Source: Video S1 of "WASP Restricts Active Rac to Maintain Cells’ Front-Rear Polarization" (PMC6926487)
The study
The authors work with Dictyostelium cells and ask what WASP, a protein that switches on the Arp2/3 complex to build actin, does in migrating cells, and how it relates to the small GTPase Rac. They compare wild-type cells with cells in which the WASP gene (wasA) is knocked out.

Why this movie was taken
To follow active (GTP-bound) Rac in living, migrating cells. Two panels: top, wild type (WT); bottom, WASP knockout (wasA-). Both are greyscale and show one fluorescent marker, PakB CRIB-GFP, which binds active Rac and is cytosolic when unbound; brighter means more marker. The cyan asterisk marks the cell rear. The paper describes an under-agarose assay, with cells moving towards folic acid, for such experiments; the exact microscope for this movie is not stated. One image every 3 s; the printed clock (min:s) runs from 00:00 to 03:06. Scale bar 10 µm.

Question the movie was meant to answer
Where in the cell is the active Rac marker during migration, how does this change over time, and does it differ between the two genotypes?

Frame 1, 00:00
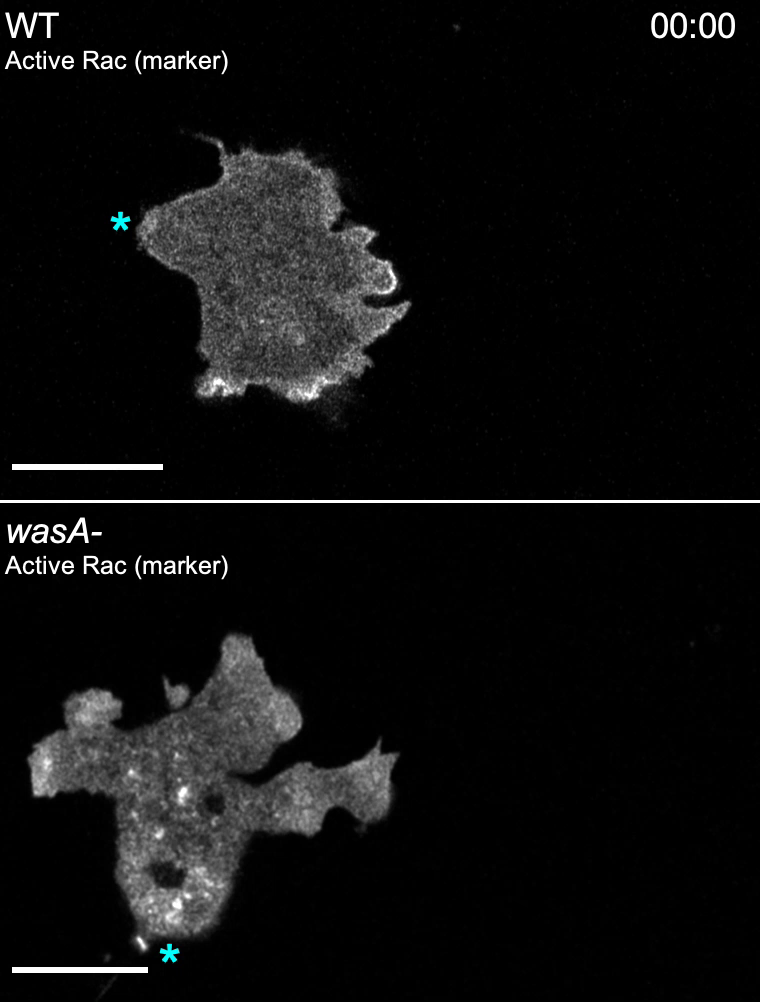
These are Dictyostelium amoebae, which migrate by pushing out actin-filled pseudopods and retracting a contractile rear. In such cells, GTP-bound Rac at the membrane engages the SCAR/WAVE complex, which drives Arp2/3 to build branched actin at the front. WASP also activates Arp2/3, and in other work it acts largely at clathrin-coated pits, which persist about fivefold longer without it (PMC5800805). PakB CRIB-GFP shuttles from cytosol to membrane wherever Rac is active, so the experiment asks whether losing WASP changes where Rac is switched on.

The wild-type cell is polarised, with a tapered rear and a broad, scalloped front. Its marker is concentrated in a thin cortical rim, strongest around a blunt frontal projection and in patches along one flank, suggesting several local sites of Rac activation. The rear tip carries only a modest rim.

The wasA- cell is split into several arms around a thick body. Marker fills the two arms away from the rear diffusely, without a comparably sharp rim, whereas one arm on the opposite flank ends in a bright band, so Rac is probably active there too. Bright puncta dot the body and cluster near the rear. These could be active Rac on endocytic or rear ventral membrane, or simply marker trapped in vesicles. The dark rounded spaces are probably vacuoles. One frame cannot show which arms are extending or whether the puncta persist.

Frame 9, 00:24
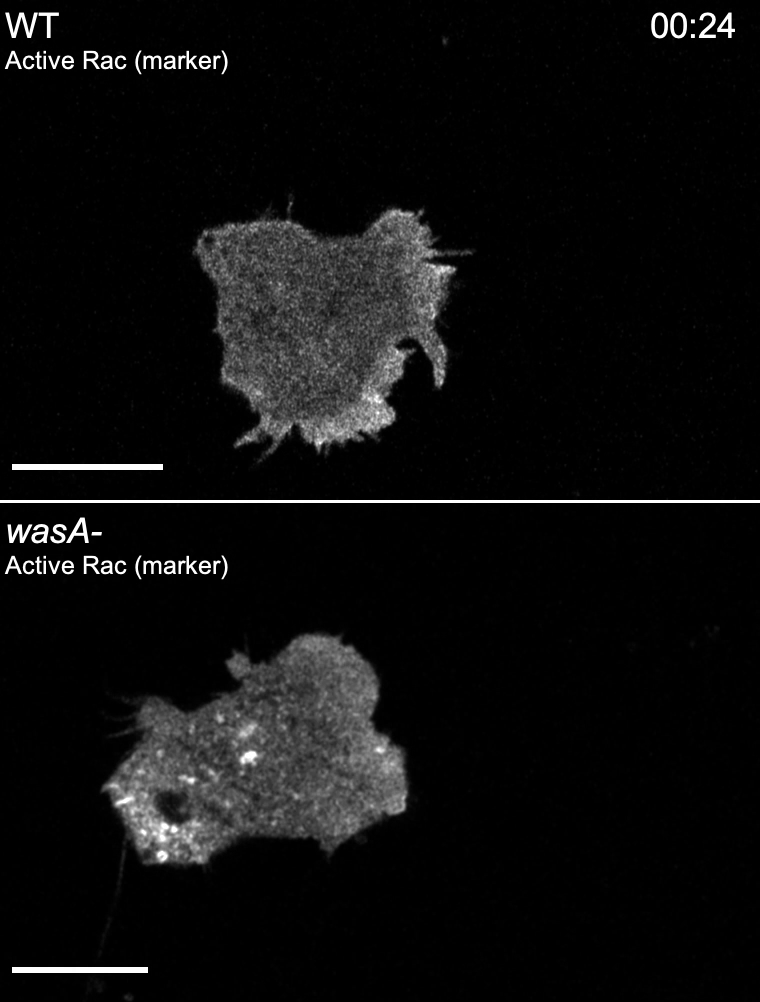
The wild-type cell is keeping Rac activation at its advancing side while reeling in its rear. The tapered tail shortens into the body, and marker-rich patches form and fade along the front within seconds. The bright rim of the blunt projection is lost, a patch flares briefly at a neighbouring protrusion, and a broad, ragged lobe on the lower front stays enriched. This turnover suggests short-lived local Rac activation, probably driving SCAR/WAVE; the rear accumulates no comparable puncta.

The wasA- cell resolves its competing arms: the two leading ones merge into a broad front with smooth lobes, while the arms on the opposite side shrink, leaving thin retraction fibres. Its lobes show only weak rim enrichment. Bright puncta persist and stay clustered at the rear as the cell reorients, some now rod- or ring-like, which favours membrane structures but does not prove active Rac. The smaller dark vacuole shrinks and disappears, probably a contractile vacuole emptying.

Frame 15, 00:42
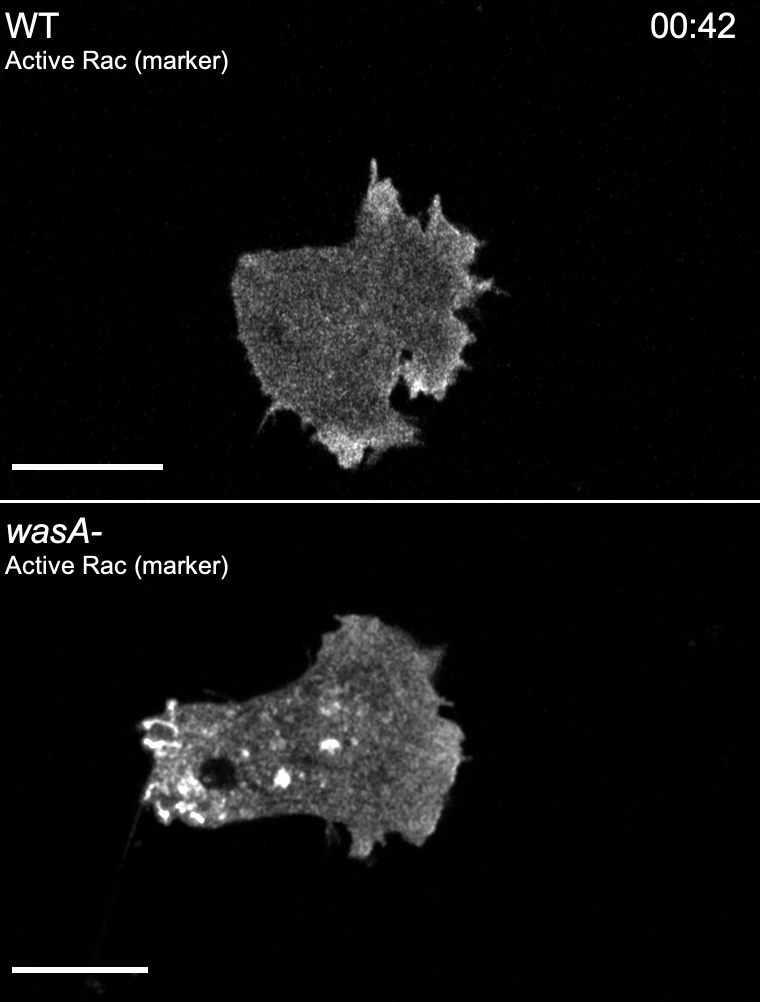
The wasA- cell has settled into a single front-rear axis, yet its strongest active-Rac signal is at the retracting end. The leading lobes fuse into a broad fan with small points along its edge, the side arm near the rear is absorbed, and the trailing half narrows. As the rear is pulled in, its puncta become brighter rods and a loop reaching inward from the rear edge, far brighter than the patchy enrichment at the front. Probably Rac stays active on rear membrane that is not cleared without WASP, perhaps at stalled endocytic sites, since clathrin pits linger in wasA- cells (PMC5800805); folding of the retracting membrane could add to the signal.

Mid-body marker clusters are less steady. One dims sharply by 00:30 and regains full brightness by 00:42, and a second appears near the vacuole at 00:33, so marker can leave and return within seconds away from the rear.

The wild-type cell keeps Rac activation at its protrusions: the hooked arm widens into a lobe with a briefly bright rim, and pointed projections form beside it. The lower front stays continuously enriched while its outline keeps changing, so a wild-type site can also hold Rac active for tens of seconds, but at the front. Its rear advances smoothly with only a faint rim and no rods.

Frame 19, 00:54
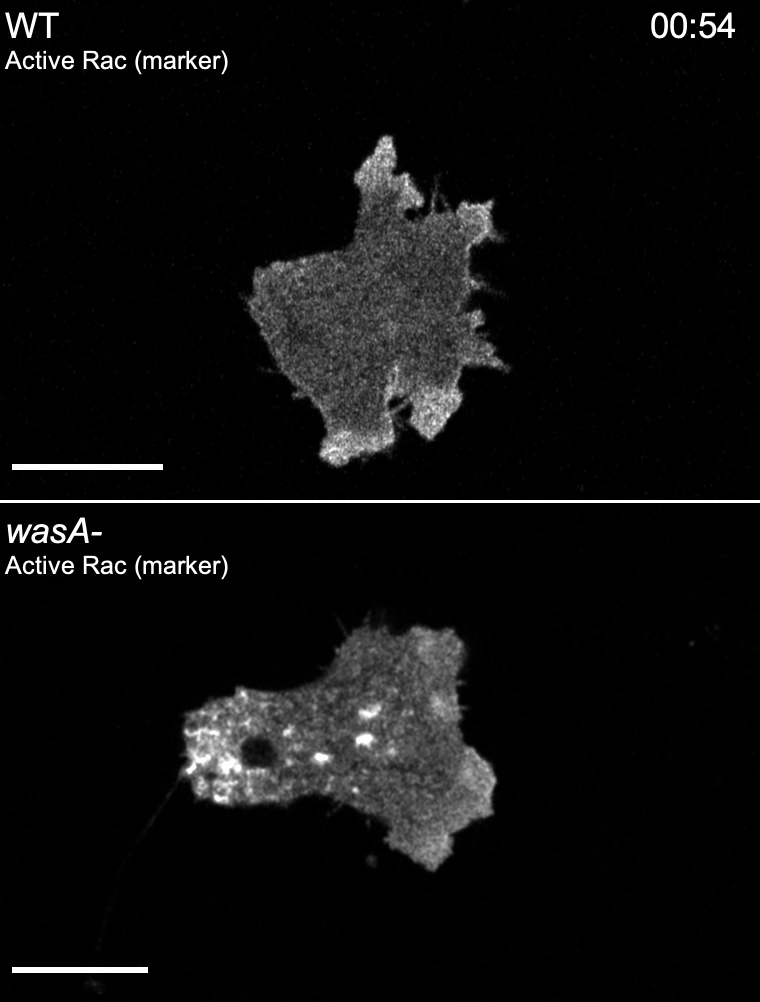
The wasA- cell now activates Rac at both ends. Its fan divides into two lobes, and the lower one pushes forward as marker spreads across it; the upper corner and a patch on the edge between also brighten. Front Rac activation therefore does not require WASP, although the brightest signal stays at the rear. There, the inward loop opens and the rods collapse into a denser mesh as the rear advances about 3 µm in 12 s, still trailing a retraction fibre. The mesh and mid-body clusters travel forward with the vacuole, so they are carried with the cell rather than fixed to the substrate. This fits internalised or tubulated membrane, but does not identify it.

The wild-type cell splits its Rac activity among competing pseudopods. An upper arm, a front corner and two lower lobes carry marker at once, while the cell body stays at a steady level, so these sites do not visibly drain the cytosolic pool of marker. Front edge between them recedes, leaving spikes; the rear moves up without bright rods.

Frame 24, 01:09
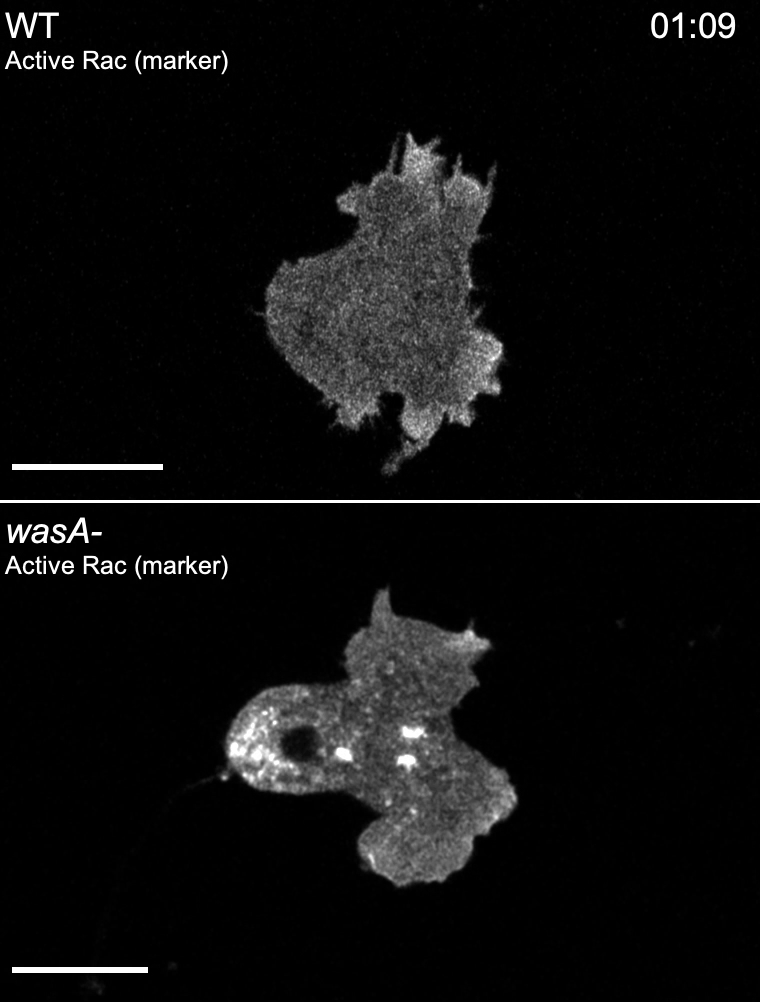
The wasA- cell now has two fronts pulling apart, and its rear active-Rac structures are being remodelled rather than cleared. Its upper and lower lobes diverge as the edge between them falls back. Small marker-rich buds erupt from the upper lobe, then fade or fill in within seconds, leaving a spike and one bright corner. Local, short-lived Rac activation therefore works without WASP.

The rear draws in about 3 µm and rounds up, and its mesh breaks into finer puncta and a few dense clumps. Some of the mesh may have been folded membrane that smoothed out, but the surviving puncta argue against folding alone. Three mid-body clusters keep pace with the vacuole.

The wild-type cell redistributes Rac activity among its pseudopods. The lower lobes dim as they shrink, one to a thin remnant, while a new bright lobe emerges at the neighbouring front. Upper protrusions broaden and crowd together. Its rear smooths and advances only about 1 µm, without bright puncta.

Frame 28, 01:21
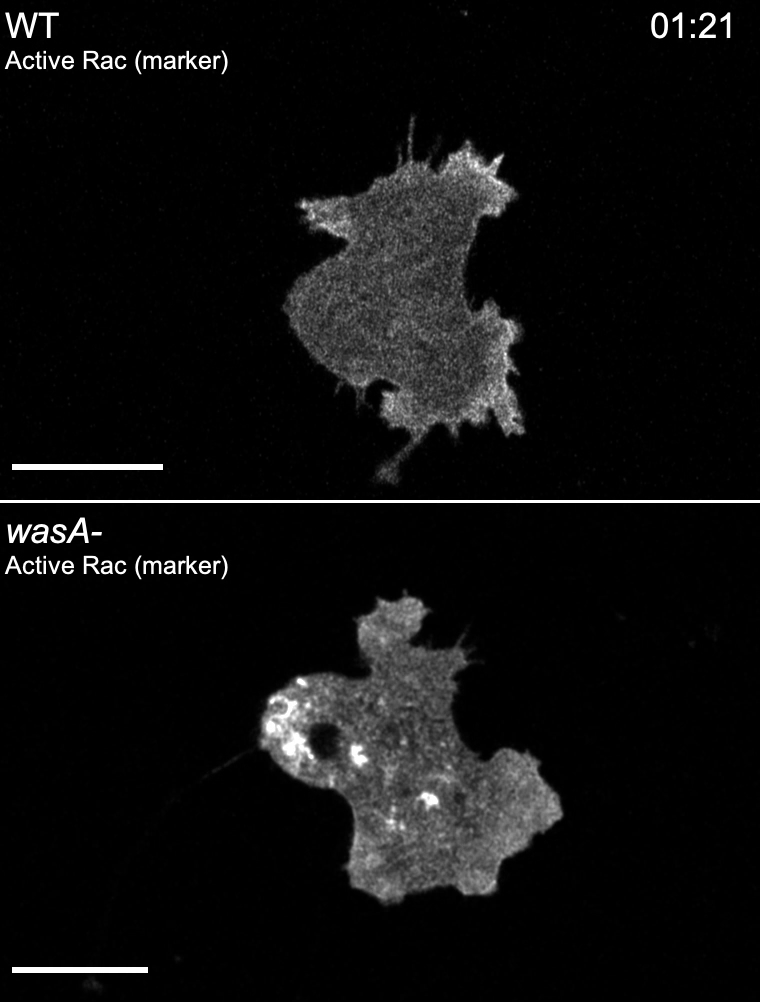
The wasA- cell appears to switch Rac on and off around a forming endocytic vesicle, so its failure to clear the marker is not cell-wide. At a corner of the lower lobe, a marker-rich edge resolves into a bright ring about 1.3 µm across at 01:15, which fades within about 6 s. This is probably a macropinocytic cup closing, then losing active Rac, though one ring does not establish it. One of the three mid-body clusters also dims over several seconds to a diffuse patch. Rear clumps and a new curved loop, by contrast, outlast the ring and travel as the rear advances about 2.5 µm. That points to slower clearance at the rear.

Its fronts keep trading activity: the upper spike swells into a lobe while the bright corner fades, and the lower lobe pushes out about 3 µm with diffuse marker.

The wild-type cell concentrates Rac in opposing front corners, and also keeps marker in a small arm on its flank toward the rear. Its central upper protrusion collapses to spikes, the front between corners hollows, and the rear edge itself advances about 1 µm without puncta.

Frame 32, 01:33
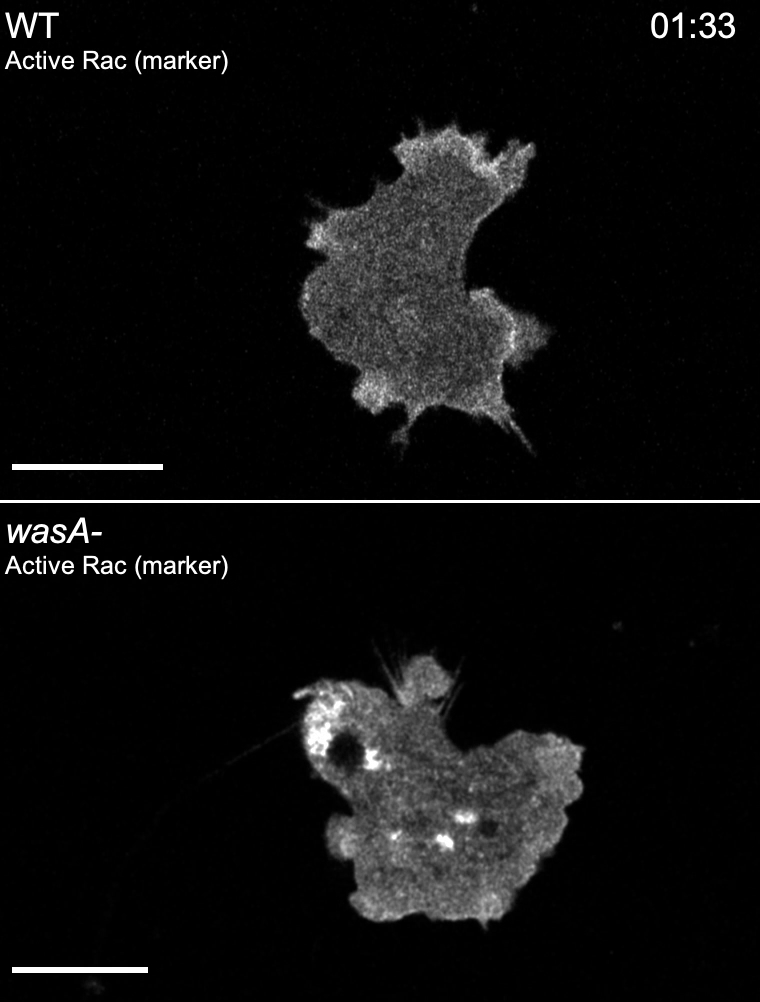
The wasA- cell resolves its tug-of-war in favour of the lower lobe. The upper lobe is pulled in to a small knob trailing retraction fibres, while its rival spreads into one broad front whose marker brightens in shifting corners. Consolidating a front therefore does not require WASP, yet the rear stays rich in active Rac. The rear advances about 3 µm with its clumps packed against the vacuole, and a bright finger appears behind it. Its tip at first barely moves while the rear recedes, so it is probably membrane drawn out behind, not a pushed protrusion. A marker-rich bud on the trailing flank, however, does extend outward by about 1–1.5 µm, suggesting misplaced Rac-driven protrusion. Mid-body, the patch left by the faded cluster brightens again by 01:27, as a small dark vacuole opens beside it. Marker therefore seems to come and go on the same structure, rather than a new one being made each time.

The wild-type cell pushes a dimmer flap beyond a bright front line, perhaps a bleb past old cortex or a thin lamella. Marker-rich buds also flank its rear, but no rods or clumps form as it advances about 1 µm.

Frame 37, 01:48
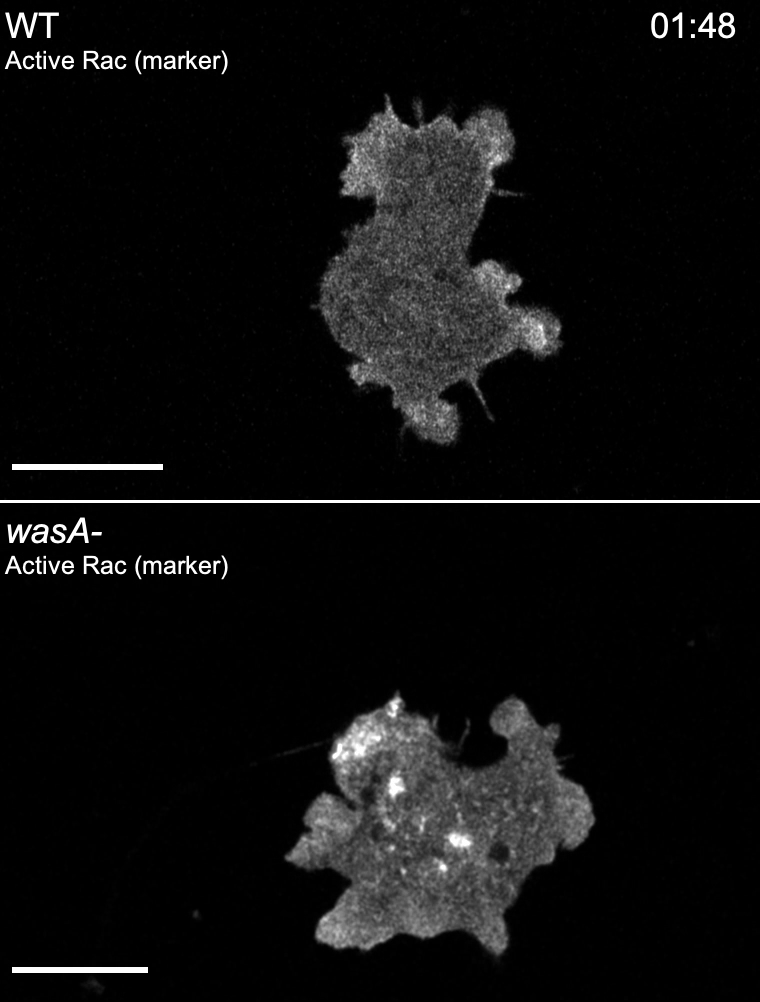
The wasA- cell now builds protrusions on its trailing flank as well as its front, losing the single front it had consolidated. The flank bud grows about 3 µm into a pointed, moderately marker-rich lobe, and the lower corner nearest the rear also pushes outward. That strengthens the case for misplaced Rac-driven protrusion. The front breaks into separate knobs, probably diluting forward drive. The old upper lobe is fully absorbed.

The large rear vacuole, about 2.6 µm across until 01:42, shrinks to small remnants by 01:48, as a contractile vacuole discharging would. The rear clumps had already loosened into a finer mesh by 01:39, before it shrank, and they persist afterwards, so they were not simply cytosol squeezed beside it. The rear finger dims and is drawn in by 01:39; a separate bright bud then appears about 2 µm farther along the rear edge. Mid-body, one cluster fades while two others stay bright and fine puncta multiply, so clearance is uneven.

The wild-type cell loses the bright line behind its flap as the flap fills with marker, consistent with Rac activation in a bleb or lamella. Its upper rear-flank bud is absorbed, the lower one shrinks, and no rear clumps form.

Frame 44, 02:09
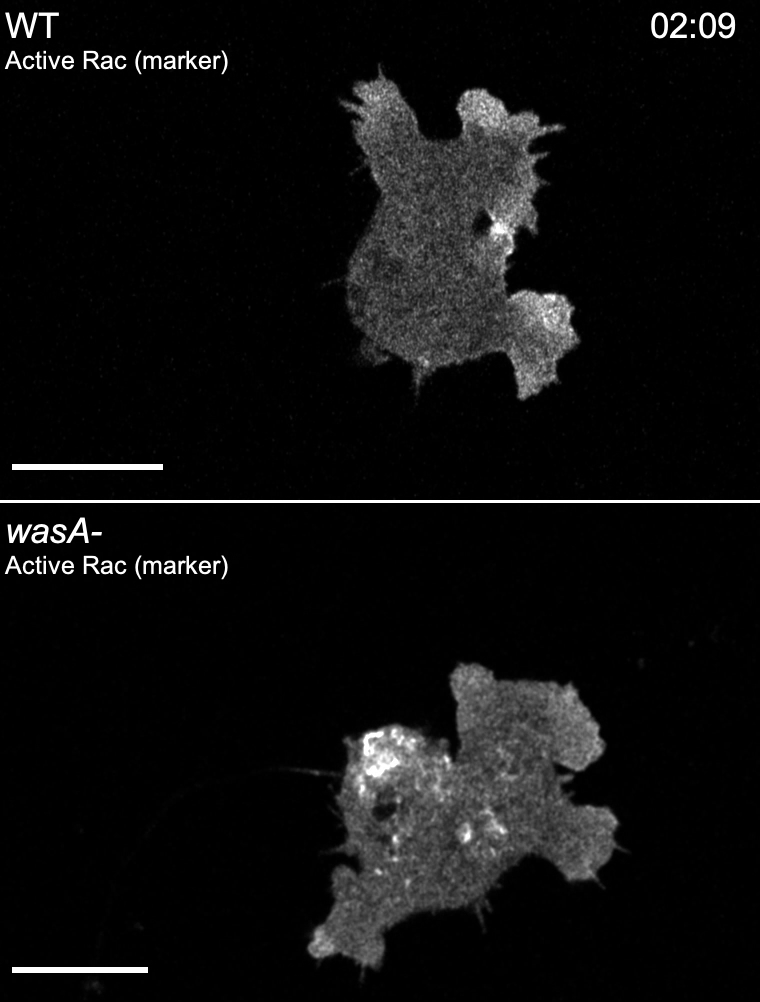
The wasA- cell abandons its trailing-flank protrusions and reinvests in the front, so misplaced Rac activity does not fix its polarity. The flank lobe is absorbed by about 02:00, leaving spikes. The corner nearest the rear becomes a thin arm, its tip left in place as the body narrows. Meanwhile the upper front knob fans out and separates from its neighbour, both with diffuse marker.

The rear advances about 2 µm and its mesh condenses into brighter loops, so active Rac is again retained there. Mid-body, both bright clusters fade between about 01:54 and 02:00. The small vacuole then vanishes at 02:03, and by 02:06 two patches brighten around its site: one close to where the vacuole was, the other about 2.5 µm behind it, near where an earlier cluster faded. Some clusters may therefore be contractile-vacuole membrane that gains marker as the vacuole collapses, rather than stalled endocytic sites, but reappearance of the old cluster fits equally well.

The wild-type cell enlarges a marker-rich lower front lobe while its bottom lobe withers. Two neighbouring protrusions converge around a dark gap and brighten where they meet, perhaps starting macropinocytic closure. Its rear advances about 2 µm without clumps.

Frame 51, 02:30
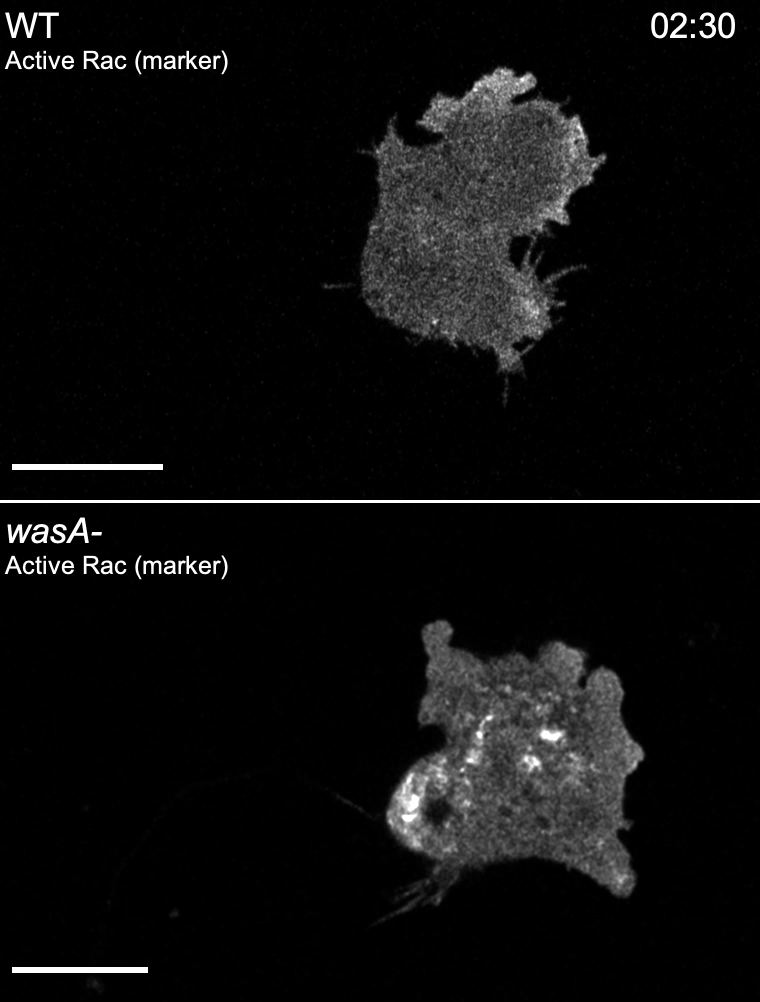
The wasA- cell consolidates its front again, filling the cleft between its two leading lobes by about 02:18 to form one broad edge, then pushing small marker-filled knobs from its corners. The old lower arm collapses to retraction fibres. As the rear rounds up and advances about 3 µm, bright folds at its outer edge smooth away, supporting membrane folding for part of that signal. Yet a dense crescent stays packed beside the refilling vacuole, so folding cannot explain it all. The two mid-body clusters persist for 21 s and travel forward with the cell body, while a chain of puncta forms between rear and body, probably membrane strung out through the narrowing neck.

The wild-type cell closes the gap between its two protrusions by 02:12; their bright contact fades within about 10 s without a visible vesicle, so simple merging is as likely as macropinocytosis. It then pulls in its lower lobe and opposing arm, concentrating marker along the upper front, while its rear advances about 1 µm without clumps.

